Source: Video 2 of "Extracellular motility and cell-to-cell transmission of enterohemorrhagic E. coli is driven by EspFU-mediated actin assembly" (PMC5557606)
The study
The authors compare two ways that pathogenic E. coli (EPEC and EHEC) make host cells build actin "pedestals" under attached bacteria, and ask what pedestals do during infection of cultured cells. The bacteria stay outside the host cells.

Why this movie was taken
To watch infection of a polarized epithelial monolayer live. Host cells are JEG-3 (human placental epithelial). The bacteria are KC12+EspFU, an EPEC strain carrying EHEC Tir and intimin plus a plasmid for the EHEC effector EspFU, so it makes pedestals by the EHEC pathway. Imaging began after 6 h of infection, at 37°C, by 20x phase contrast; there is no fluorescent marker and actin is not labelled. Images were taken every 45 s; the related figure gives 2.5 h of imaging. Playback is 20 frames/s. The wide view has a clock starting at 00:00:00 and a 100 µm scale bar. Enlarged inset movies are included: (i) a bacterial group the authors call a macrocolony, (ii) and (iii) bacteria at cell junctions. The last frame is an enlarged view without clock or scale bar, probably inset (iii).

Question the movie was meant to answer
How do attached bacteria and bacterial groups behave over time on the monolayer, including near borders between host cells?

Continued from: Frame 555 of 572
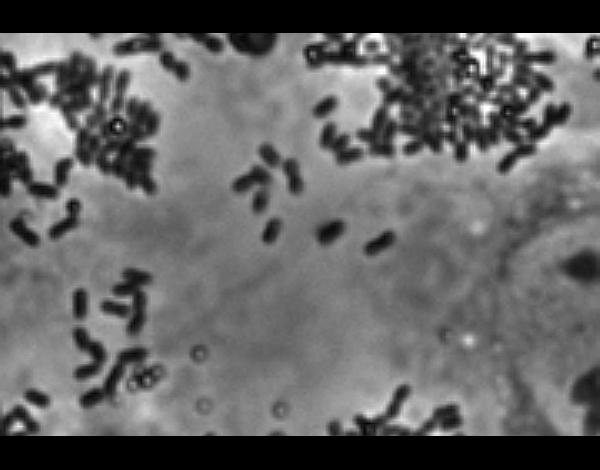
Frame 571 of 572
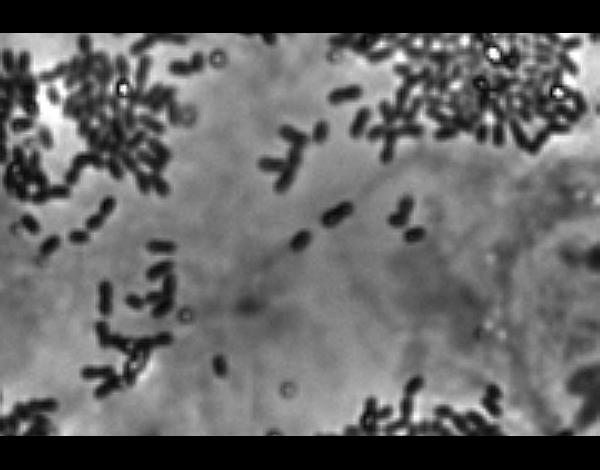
The crossing candidate is now better supported: the host border reappears during this interval, running through two border rods and on toward the macrocolony, and the candidate stays beyond it, on the side of the large-nucleus cell. Over these 12 minutes, to about 1:47, it lengthens to about 4 µm, becomes hinged and flexes both ways, as a bacterium close to dividing would. It also ends about two micrometres farther from its sister. In the last minute, a blurred rod passes beside it, and a two-lobed rod and a separate short one then lie there, more bacterial length than before, so a passer-by probably accompanies or hides the division.

The recent arrival below the central group shifts back and forth within minutes, then settles at the border beside the anchored sister, probably loosely attached at first.

The central group closes up into a branched cluster again. At far left, a rod splits and a chain separates, so division and dispersal continue. The left clusters and the large nucleus drift the same way, so host movement contributes. Other rods come and go, while the macrocolonies loosen but persist on a still-joined host sheet.

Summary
JEG-3 cells form a joined epithelial sheet, with *E. coli* growing outside the cells on its surface. From other work, intimin on the bacterium binds injected Tir, and Tir, IRSp53/IRTKS, EspFU, N-WASP and Arp2/3 build pedestals (PMC2924363); none of these is visible here. In the wide view (0:00 to 1:53), scattered groups grew denser, then loosened at their margins after about 0:54. One host cell rounded up and probably died. Another lost its nucleoli between about 1:42 and 1:46 and had broken down by 1:53. Most cells stayed spread.

The three enlarged views replay parts of this same field at 45 s per frame, so their events ran side by side and must not be added. In the first (0:11–1:53), the central macrocolony widened on one host cell, from roughly 220 to 620 µm², then shed rods from its rim. In the second (0:00–1:53), on the cells just below it, three rods near a junction became a loose colony of a little over twenty. In the third (0:10–1:48), elsewhere in the sheet, bacteria divided, separated and regrouped beside a point where three cells meet. Division with retention built the colonies; short movements, probably pedestal-driven, dispersed them, and arrivals added rods.

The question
The movie answers this partly. It shows clearly that attached bacteria multiply into persistent macrocolonies, which spread and loosen without migrating as a whole (frames 153–289). Daughters pivot, separate and regroup (291–441, 443–571). A linked pair and a small cluster moved at about 0.4–0.6 µm/min, at the low end of the 0.40–2.09 µm/min reported for labelled EPEC pedestals (PMC6310289), so pedestal crawling is plausible. Near borders, one bacterium divided where cells meet (517–535), and a probable daughter stayed beyond the border once the line reappeared (535–571). This is the best crossing candidate, but the border was faint at the key moment and a passing rod blurred its last minute. The movie therefore does not show that junctions block or permit passage. Nor, without labelled actin or a non-pedestal control, does it show that pedestals drive movement.

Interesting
Separated bacteria regrouped (465–487, 555–571), and the first of these groups later reopened. Contact adhesion between bacteria, perhaps through pili, could counter dispersal; in EPEC, losing pilus retraction increases autoaggregation (PMC4810605), but pili were not examined here. I am confident of the regrouping, but not of its cause. Compare pilus mutants and EspFU-deficient bacteria, tracking each against host landmarks.

Some rods appeared and vanished within minutes while neighbours stayed (433–465), and one shifted several micrometres per frame before settling and growing (506–535). This suggests a weakly attached stage before firm Tir–intimin binding. I am fairly confident of the turnover, less so of the stage; focus changes could hide some rods. Image a fluorescent strain in three dimensions under gentle flow, comparing Tir and intimin mutants.

A host cell broke down within about 10 minutes (1:42–1:53), while many heavily colonized cells stayed spread. Damage may depend on host state or injected effectors more than on bacterial number; in intestinal cells, Tir clustering can trigger pyroptosis without actin polymerisation (PMC7773185). This is tentative, resting on very few cells. Score bacterial load and death dye uptake cell by cell, including uninfected and secretion-deficient controls.

